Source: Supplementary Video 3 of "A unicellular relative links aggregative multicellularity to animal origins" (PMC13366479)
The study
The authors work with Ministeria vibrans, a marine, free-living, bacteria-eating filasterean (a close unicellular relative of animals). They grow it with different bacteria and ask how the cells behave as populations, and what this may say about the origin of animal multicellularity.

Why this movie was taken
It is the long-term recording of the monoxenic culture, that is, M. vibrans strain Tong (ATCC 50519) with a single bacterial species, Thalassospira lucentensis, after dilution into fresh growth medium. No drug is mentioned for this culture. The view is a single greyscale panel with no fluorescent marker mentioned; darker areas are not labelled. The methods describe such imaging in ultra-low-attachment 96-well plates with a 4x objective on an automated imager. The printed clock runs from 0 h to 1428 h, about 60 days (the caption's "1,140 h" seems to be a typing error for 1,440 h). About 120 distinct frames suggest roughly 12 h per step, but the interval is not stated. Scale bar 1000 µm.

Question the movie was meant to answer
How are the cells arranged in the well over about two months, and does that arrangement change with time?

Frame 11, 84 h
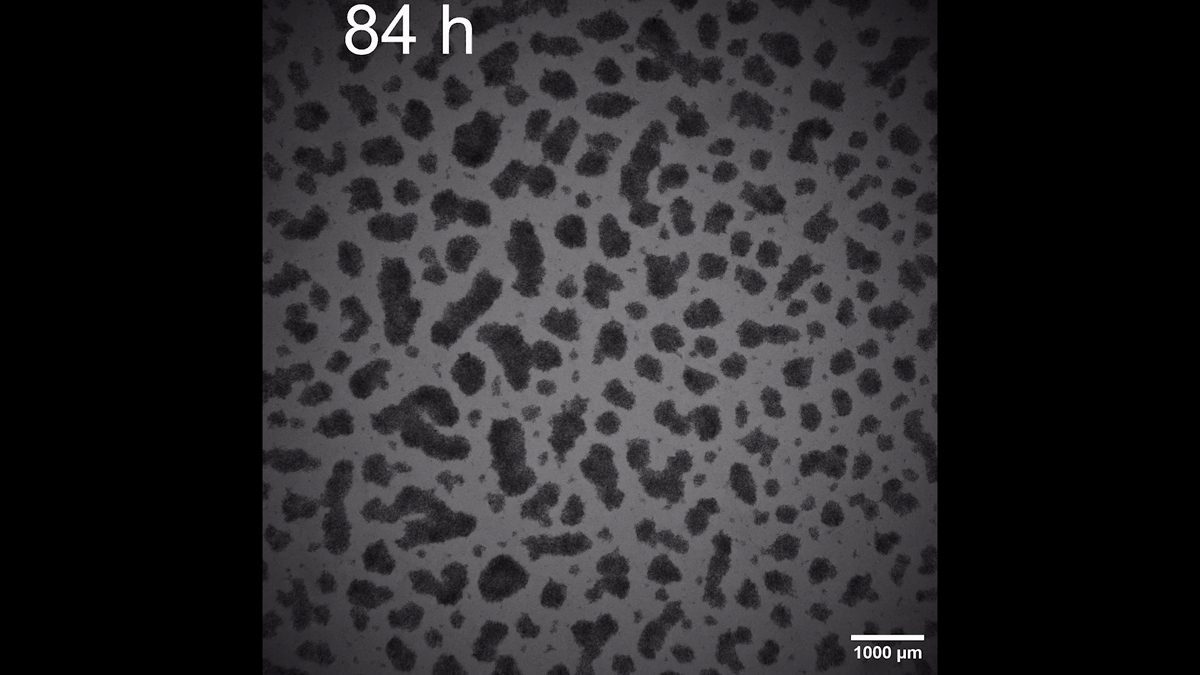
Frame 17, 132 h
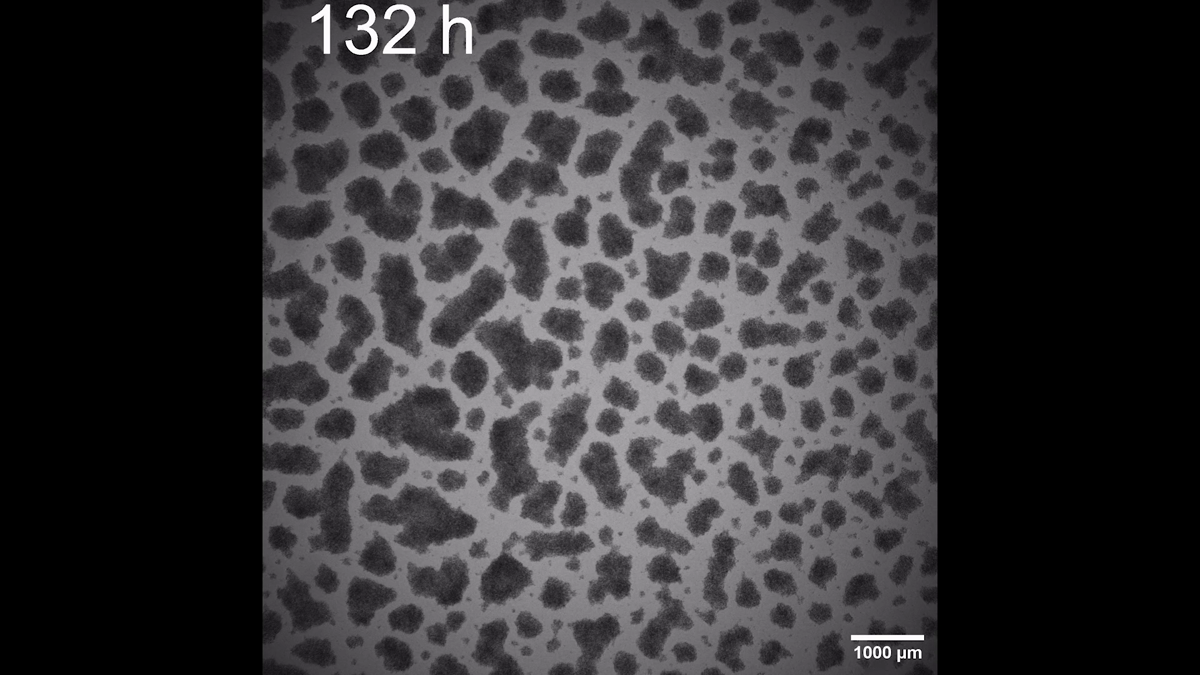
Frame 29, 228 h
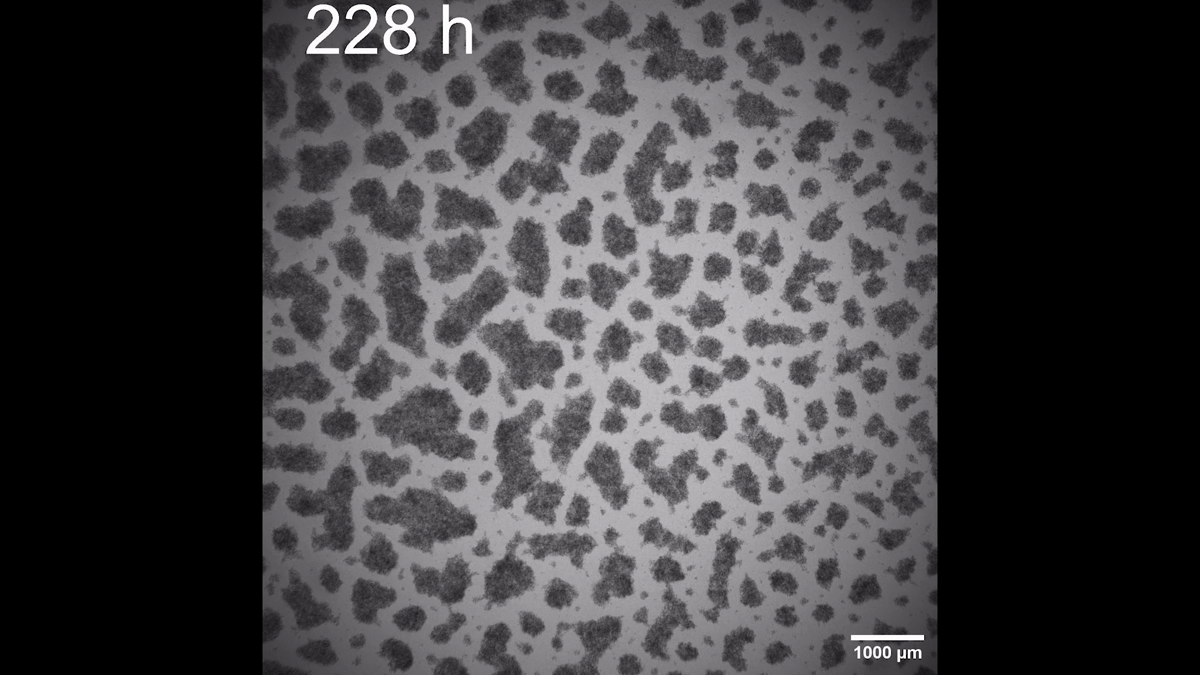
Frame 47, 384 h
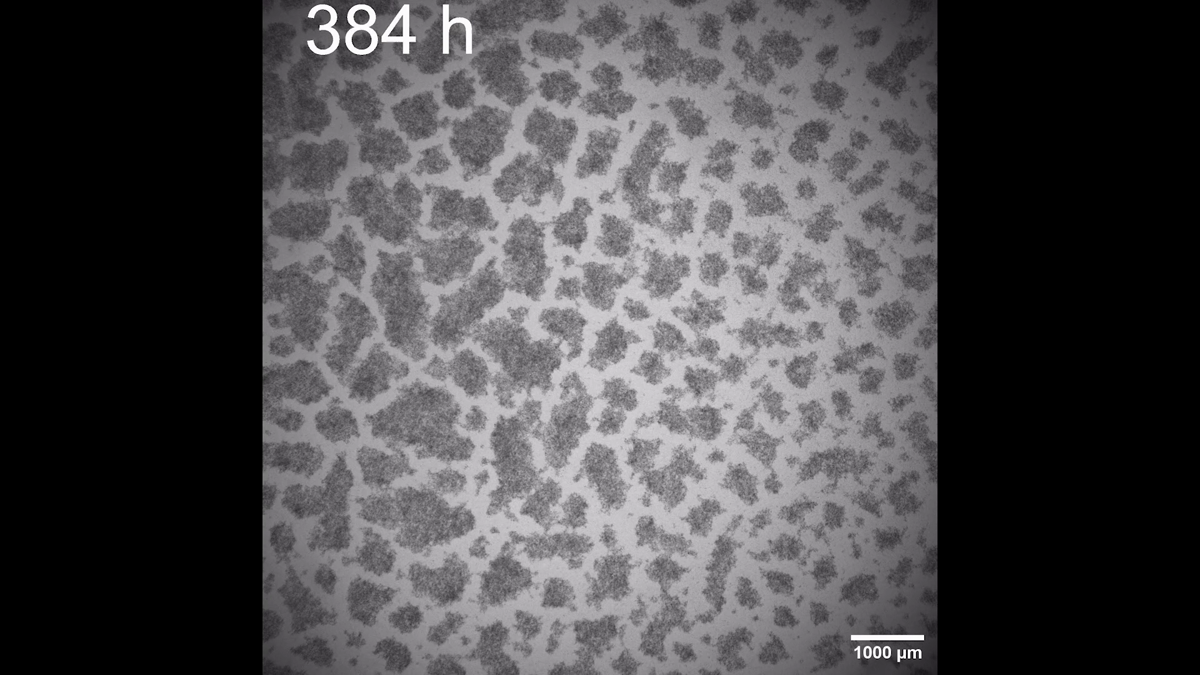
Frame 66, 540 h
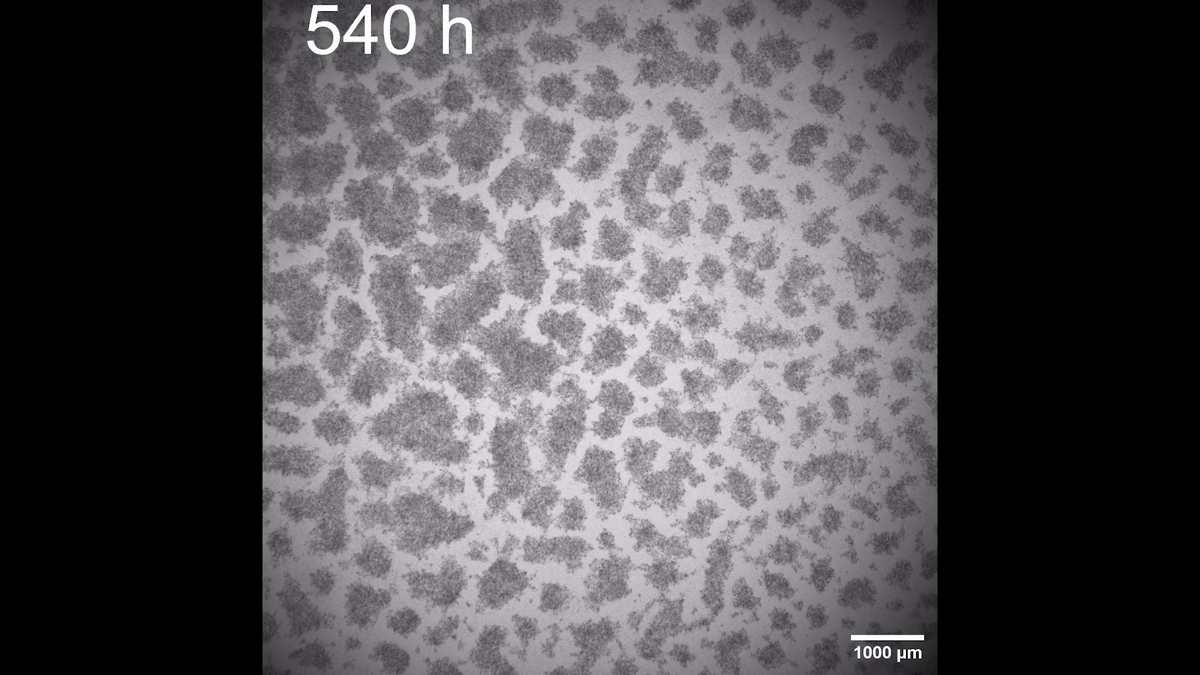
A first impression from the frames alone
Aggregates keep a 'fossil' of how they assembled: original arms stay denser and old clefts remain as paler zones or seams for weeks. Frames: at 84 h the upper aggregate is an open hook and the lower one a notched V. By 108-132 h both clefts fill with paler material. In the late close-ups the former upper arm of the hook is still a darker cap over a paler, streaky interior, and a pale seam separates the left lobe of the arrowhead from its main body from about 850 h to the end. Inference: cells from different starting clumps probably do not mix, even through the paling, spreading and re-darkening. In a mixed or fluid aggregate the density differences should even out. If correct, neighbour relations, and possibly kin patches, could last as long as the group.

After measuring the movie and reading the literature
Cell clumps keep their week-one density layout
In one two-month culture of a single-celled relative of animals, the denser and paler zones that clumps had in the first week were still recognisable at the end in 97 of 105 clumps, while the earliest joins had mostly faded and one striking pale seam proved to be new.

The first reader proposed that Ministeria aggregates keep a fossil of their assembly: early arms stay dense, old clefts stay pale, so cells do not mix. The density part holds. The seam does not, and the mixing part is untested: one pixel is 13.7 µm, no cell is labelled, and nothing shows whether the late culture lives.

Seen. I removed repeated frames, registered the well and converted it to optical density. With distance to the edge removed, the layout at 132 h agrees with that at 1428 h in 97 of 105 aggregates (median r 0.59; 180° null -0.22), and from 84 h in 91 of 105. Eight and fourteen do not agree. The hook and arrowhead (0.67, 0.70) are stronger than the usual aggregate. Ground filled between 84 and 132 h is still about 18% paler 54 days later, in 20 of 20 aggregates.

The arrowhead's pale seam is not its old cleft. The real gap closed by 108 h. The seam lies about 200 µm away, where there was only a shallow dip, and is a trough by 456 h. Many early joins fade: ground filled between 72 and 84 h is at 0.93 at the end (p=0.056, about 16 of 23 below 1). In two short movies older gaps are nearer even than recent ones, though not fully (Video 1 0.99, Video 8 0.955).

What changes is the persistence of texture. At about 15-50 µm, its one-week correlation is about 0.2 up to 228 h, then 0.59 from 384 h, 0.80 from 540 h and 0.98 from 1080 h. This is pooled over aggregates in one well.

Inferred. I read this as gradual arrest: labile, then solid-like, keeping the layout near setting. Early texture change could include growth, death or focus. Between 84 and about 400 h, a stable coarse map with changing texture could hide exchange of cells, so only absence of large net redistribution is supported. The late freeze may be dormancy or death; the density fall to 720 h and fixed background texture fit that. Kin patches remain a possibility.

The paper reports 60-day persistence and mean area (Fig. 3d, legend read; image not available) and suggests possible rearrangement from gene expression. Its authors left cell tracking in aggregates for later. The nearest opened work is ovarian cancer spheroids that mature from fluid to immotile. Two dyed lines, mixed as clumps and imaged for weeks with a viability stain, would decide it.

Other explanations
1. Density is held by the place (thickness, matrix, adhesion) while cells exchange. For: texture turns over at 84-300 h while the coarse map stays. Against: after about 540 h the texture itself is nearly static. About 35% before 400 h, under 10% later. Not testable without labels.

2. The late field is dead, dormant or residue, making late persistence trivial. For: mean interior density falls from 0.92 (96 h) to 0.28 (720 h); sparse background texture also becomes fixed (one-week r 0.44 from 720 h, 0.83-0.88 from 912 h). Against: no direct evidence of death; density returns to 0.37 by 912 h, possibly optical. About 45% as contributor to the late freeze. It does not explain memory across 130-400 h.

3. Edge geometry. Against: edge distance regressed out or matched; negative 180° null. Under 5%.

4. Camera shading, repeated frames, compression. Against: repeats dropped; pattern follows the well through shifts to 11 px; a 3 px offset drops late texture r to 0.22. The 156/168 h pair is suspiciously alike (0.975) and may be a reused image. Under 3% for the coarse memory; compression could inflate fine late correlations slightly.

5. Seam is the original join. Against: position and timing. For: a weak dip or density step was already at the later seam from 84-96 h. About 10-15%.

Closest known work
Nearest opened: PMC8358442 (passages). Ovarian cancer spheroids start with intercellular movement and coalescence, then mature to immotile cells that neither coalesce nor admit cells, linked to a matrix coat. Same: fluid then set. Differs: organism, labelled cells, 24 h co-culture tests. Left as new: the timing over weeks in Ministeria and a coarse layout surviving the labile phase, in one well.
PMC13366479 (source, opened): same movie; stable area and persistence, internal layout not analysed in what I read.
PMC3870316 (passages): Capsaspora aggregates compact with cohesive extracellular material; no long internal memory in passages read.
PMC7387529 (passages): spheroid fusion beyond the liquid drop model; no weeks-long seam memory in passages read.
PMC6170782 (abstract and passages): adhesion promotes clonal mixing in bacterial colonies, a warning against inferring kin patches.
PMC13310138 (passages): labelled Myxococcus strains segregate, isogenic strains mix.
PMC11047097 (abstract opening only): stable clonal sectors on corrugated surfaces.

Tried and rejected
Seam as original junction: position and timing do not match. Preservation of all founding joins: not supported by the 72-84 h set (0.93, p=0.056) or the oldest gaps in Video 1 (0.99), though fading is incomplete in Video 8 (0.955, p=2e-7). Edge geometry and camera pattern rejected. Mixing and viability: not testable here. Per-aggregate count of the texture freeze: not done. A check returned nothing and was repeated lighter. Streaks inside the hook not pursued; compression could make them.

